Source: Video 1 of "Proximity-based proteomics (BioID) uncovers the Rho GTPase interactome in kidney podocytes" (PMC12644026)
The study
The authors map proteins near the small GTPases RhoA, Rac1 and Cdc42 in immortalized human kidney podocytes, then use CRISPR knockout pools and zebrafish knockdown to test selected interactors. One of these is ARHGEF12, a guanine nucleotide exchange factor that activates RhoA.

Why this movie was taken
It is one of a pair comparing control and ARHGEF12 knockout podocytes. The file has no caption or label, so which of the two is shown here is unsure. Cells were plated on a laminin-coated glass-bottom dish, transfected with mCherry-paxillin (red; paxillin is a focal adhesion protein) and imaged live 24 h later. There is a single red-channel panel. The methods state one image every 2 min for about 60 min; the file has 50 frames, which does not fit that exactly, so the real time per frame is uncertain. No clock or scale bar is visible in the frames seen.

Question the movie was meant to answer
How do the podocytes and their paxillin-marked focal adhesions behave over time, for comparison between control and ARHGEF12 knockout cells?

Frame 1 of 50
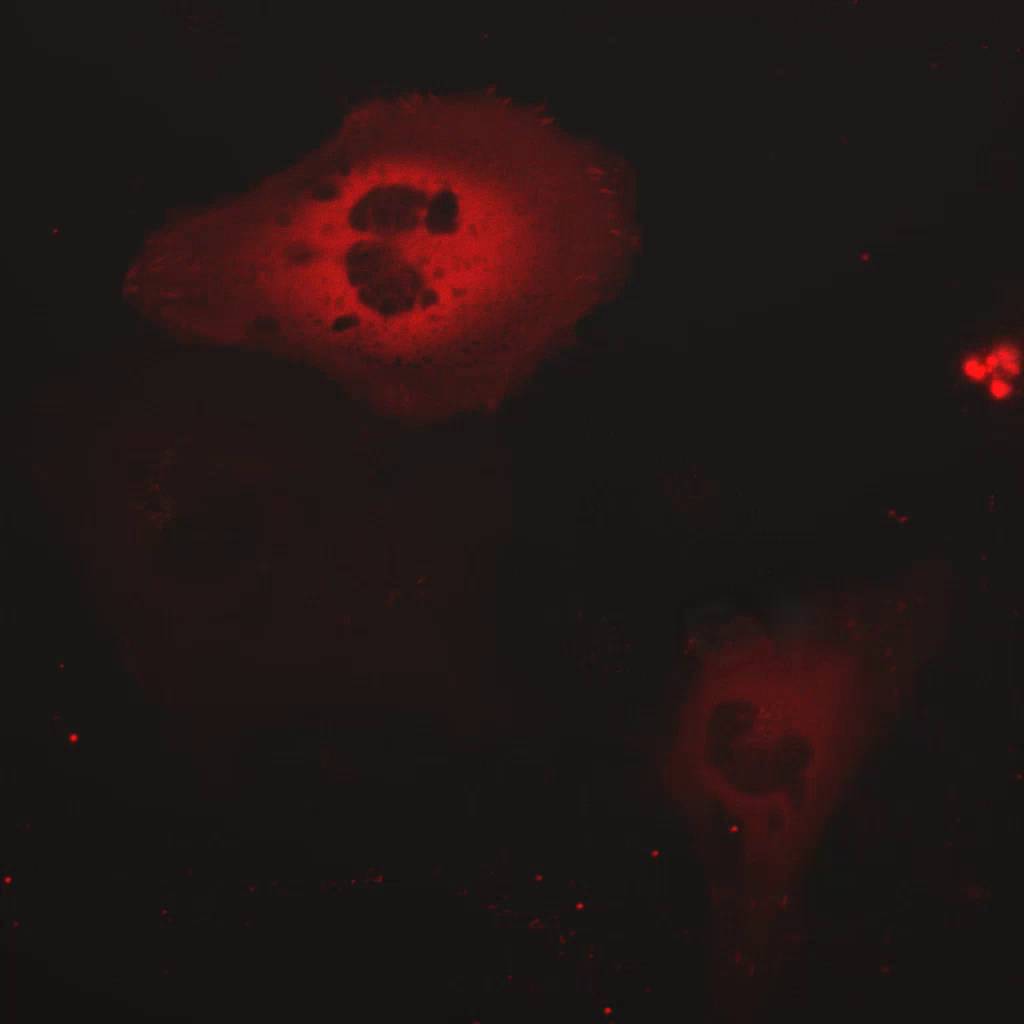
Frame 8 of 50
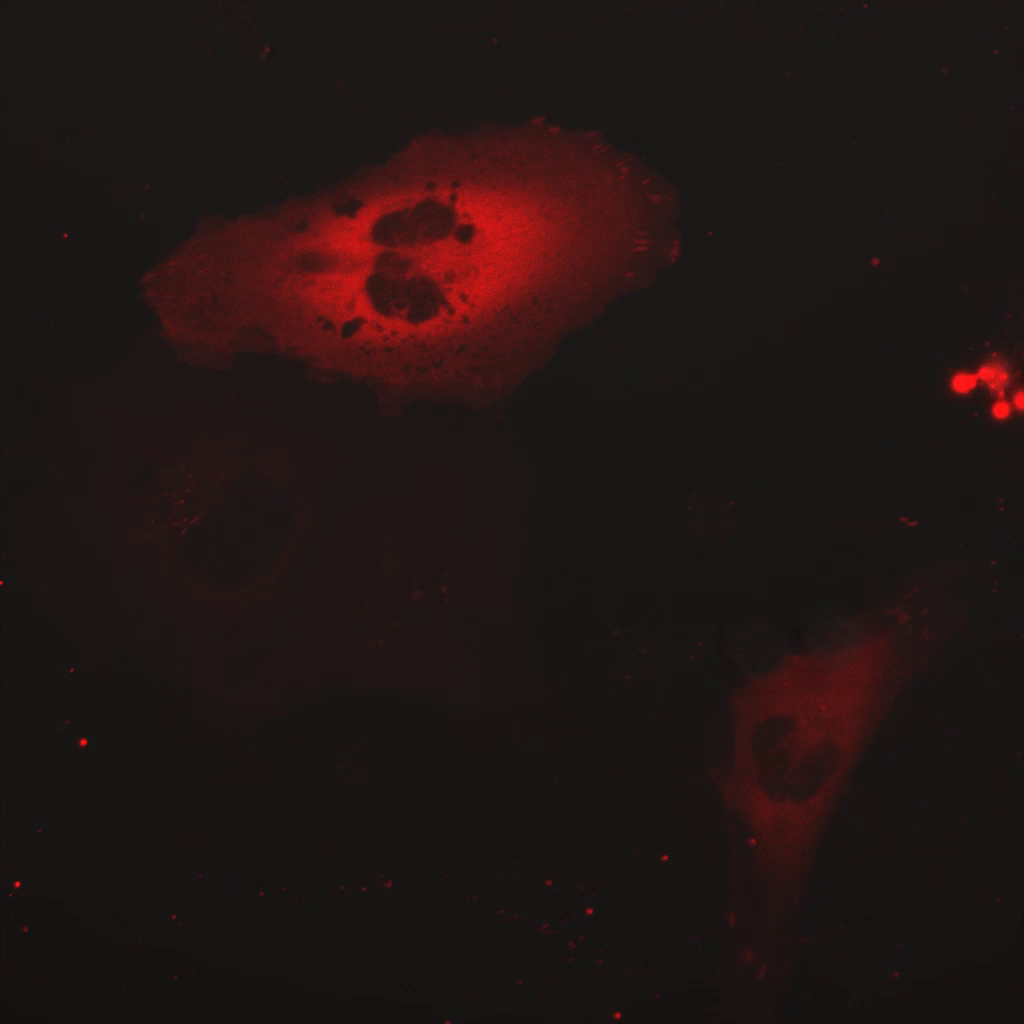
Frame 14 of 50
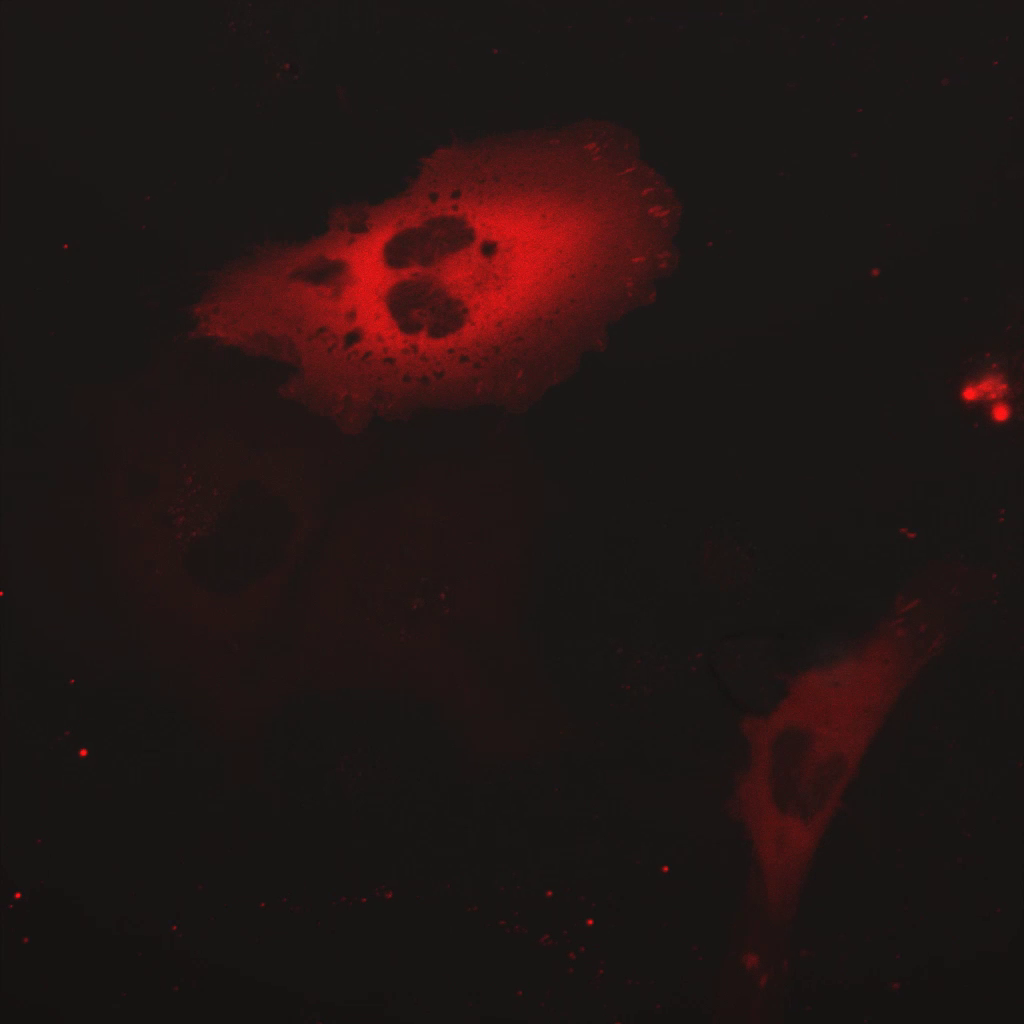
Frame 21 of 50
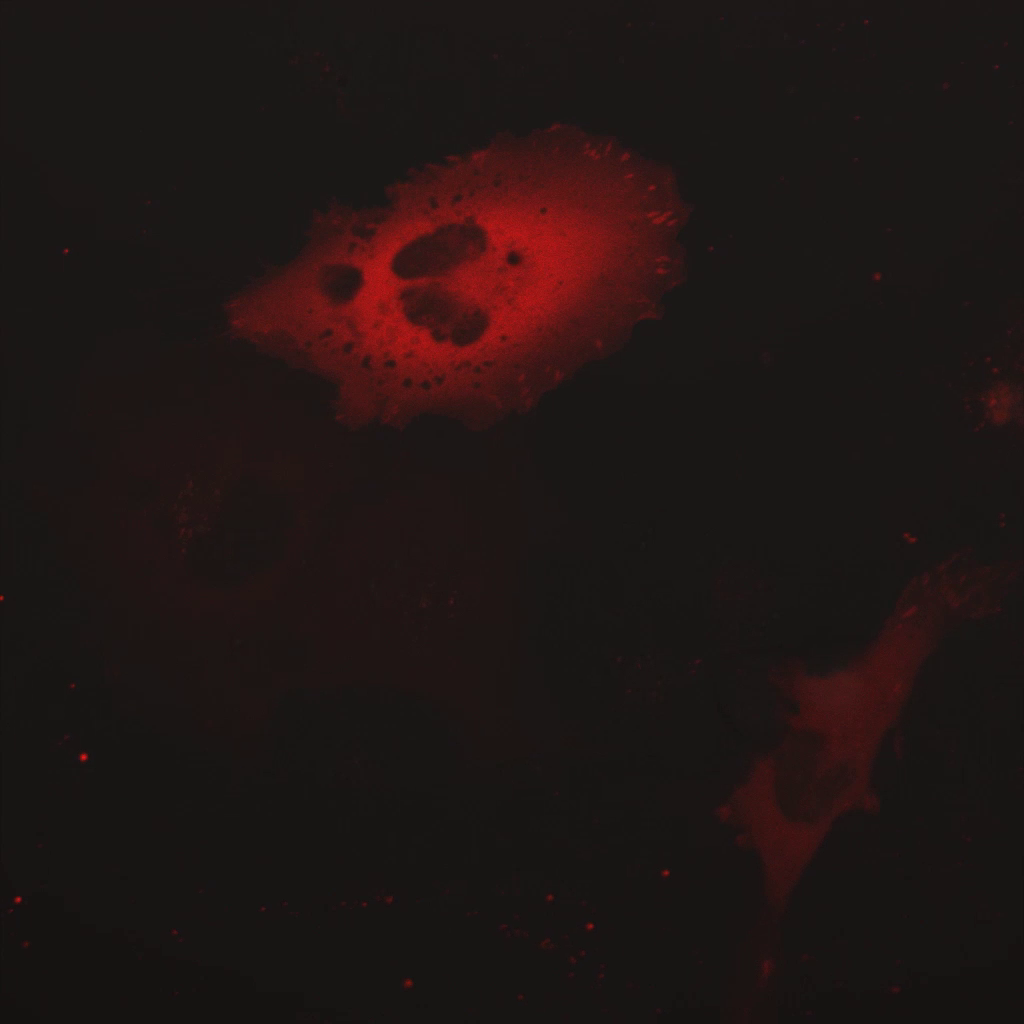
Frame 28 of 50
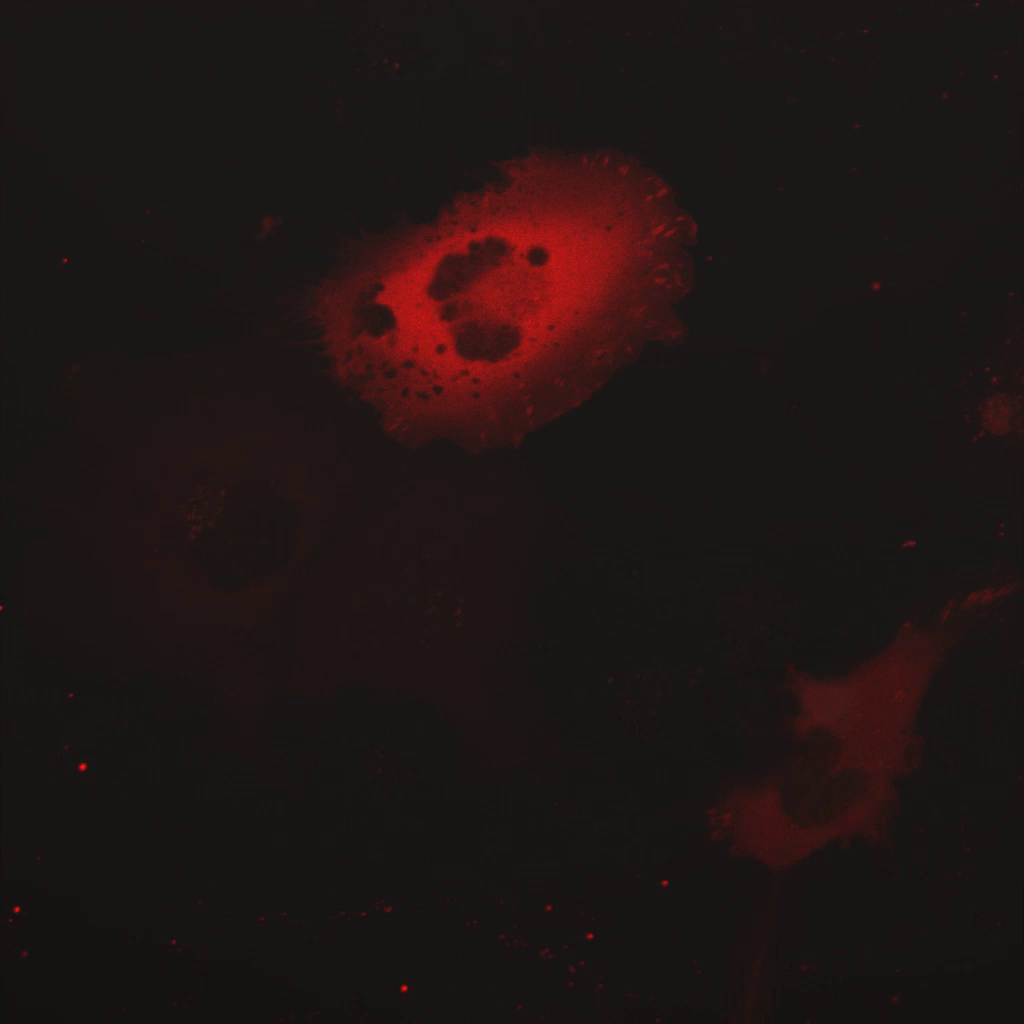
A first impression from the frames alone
Nuclear shadow changes from two broad regions to a rosette of rounded lobes as the cell loses spread area. Seen: two large paxillin-poor regions in frames 1–24 become indented and joined in an arc by about frames 26–31, then resolve into about five or six rounded lobes around a granular pocket by frames 37–50. The change runs alongside loss of spread area, and the cell keeps migrating. Known: spreading and actin tension flatten nuclei, and loss of tension can wrinkle or lobulate them. Inference: releasing rear adhesions may slacken the nuclear envelope so that lobes round up around the centrosome–Golgi region, which would make nuclear form a reversible readout of podocyte adhesion. Alternatives are a changing optical section, several nuclei or fragments, some lobes being vacuoles, or early stress-related fragmentation.

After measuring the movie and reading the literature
Folded nucleus looks beaded as one cell contracts
In one of three bright kidney podocytes filmed, the image section through an already folded, horseshoe-shaped nucleus shrank as the cell pulled in, and its creases opened until it looked like four or five separate beads, which fits the known wrinkling of nuclei in rounding cells but could partly be a shifting focal plane.

What cannot be tested comes first: the movie has no DNA or lamin label, no z-stack and no perturbation. The nucleus is seen only as a place where mCherry-paxillin is missing, in one plane.

The reported change from two broad regions to a rosette is real in appearance, in 1 of 3 well-expressing cells. Its starting point was misread. In frames 2-6 the shadow is already a horseshoe cut by thin bright furrows into about five compartments around a paler pocket. The furrows fade mid-movie and return as deep clefts. Clefts near the two main late positions are present in all nine frame blocks, though one drifts 34 degrees and may merge with a neighbour; another is new from frame 35. Cell area falls 44% at a fixed threshold, or 34% at a brightness-scaled one, and nuclear section area 45%. Separate pieces at a strict cut rise from 2.3 to 4.5. In 5 of 5 frame pairs matched for background-cell brightness, the late section is smaller and in more pieces.

Much speaks for caution. Section area follows a whole-field flicker (rho 0.57) at least as strongly as it follows detrended cell area (0.45). Within frames 38-50, dimmer frames look more beaded (-0.49). Frame-to-frame changes of cell and nucleus are not coupled, and the trends break at different frames. The second cell in Video1 contracts and looks more folded by eye, but forms no rosette. In Video2 furrows sharpen, fade and are replaced while cell area changes by 9%. Lobe number in one plane is thus a poor readout of adhesion.

The best reading, about 55%, is a pre-folded nucleus becoming less flat as the cell contracts, so that excess envelope opens existing creases. Rounding followed by reversible nuclear wrinkling is established in other cells (PMC13650492; models). A shifting optical section through an unchanged lobed nucleus is the main rival, about 28%. Cause, envelope tension, nuclear height, the pocket's identity and reversibility are untested. The isolated round body at upper right is probably a vacuole.

The source paper uses these videos only for motility and adhesions; Fig 8, its only relevant figure, does not discuss nuclear shape. What is left as new is narrow: bead-like separation along pre-existing clefts in one migrating podocyte. It is a modest case of known behaviour.

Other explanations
1. A shifting or drifting optical section through a nucleus that was lobed throughout, without real reshaping (about 28%; some contribution is near certain). For: furrows in frames 2-6; area and piece count follow flicker even within late frames; Video2 furrows change without comparable shrinkage. Against: a sustained 45% loss of section area and 5 of 5 brightness-matched pairs; adhesion streaks still visible at the edge late. Brightness matching does not exclude a rise of the nucleus relative to the focus.
2. Microtubule or dynein pulling toward the pocket opens the clefts, contraction being incidental (about 9%). For: clefts point at the pocket; a model proposed for HL-60 lobulation (PMC516025). Against: no microtubule marker; latrunculin, not nocodazole, induced wrinkles in PMC13650492.
3. Several nuclei or micronuclei from the start (about 5%). For: pieces separate at strict cuts late. Against: early compartments are divided only by thin furrows and the halves join at the loose cut in frames 25-30.
4. Vacuoles as main lobes (about 2%). The isolated round body at upper right is darker than the lobes in frames 5, 6, 34 and 36 (0.19-0.21 against 0.30-0.36) and changes shape in frames 1-4, so it is probably a vacuole and one apparent lobe is not nuclear. In frames 40-50 its darkness overlaps that of the lobes, so darkness does not settle it.
5. Stress-related fragmentation (about 1%). Against: the cell keeps migrating with edge adhesions to frame 50. For: it contains many vacuole-like bodies.

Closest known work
PMC13650492 (opened): nearest. Live lamin B1 imaging in MCF10A and RPE1: cell rounding, then nuclear rounding and wrinkles, reversed on re-spreading; wrinkles also come and go in untreated MCF10A. Same: loss of spread area, smaller nuclear section, more folding. Differs: envelope marker and 3D, trypsin or latrunculin, many cells, no rosette around a pocket in the passages read. Left as new: only bead-like separation along pre-existing clefts in one unlabelled, migrating podocyte.
PMC12910434 (opened): HUVEC rounding with cytochalasin D wrinkles the lamina at constant volume and area.
PMC10308086 (opened): excess-area model; folds in rounded cells, smooth in spread cells.
PMC516025 (opened): HL-60 lobulation needs microtubules; centrosomal region often surrounded by lobes. Differs: days-long differentiation in a leukemic line.
PMC12376529 and PMC13378562 (abstracts only): wrinkling in progerin-expressing and giant cancer cells.
Two podocyte searches found no report; a third was refused at the limit.

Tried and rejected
A first mask counted the upper-right round body as a lobe and lost lobes in frames 8 and 20; the replacement drops most isolated round bodies, but frames 1, 8 and 10 still include vacuole or cytoplasm edges. Distance-transform lobe counts ran 2-8 with no useful early trend. Furrow score did not follow detrended cell area (-0.02). Video2 dark-piece counts are unreliable: cytoplasm is near saturation and masks have false holes. Nuclear segmentation of the second Video1 cell failed in frames 21-31. Debris brightness could not separate focus from illumination. The brightness-matched test rests on 5 pairs from one cell, and a dimming field could itself shift the match.

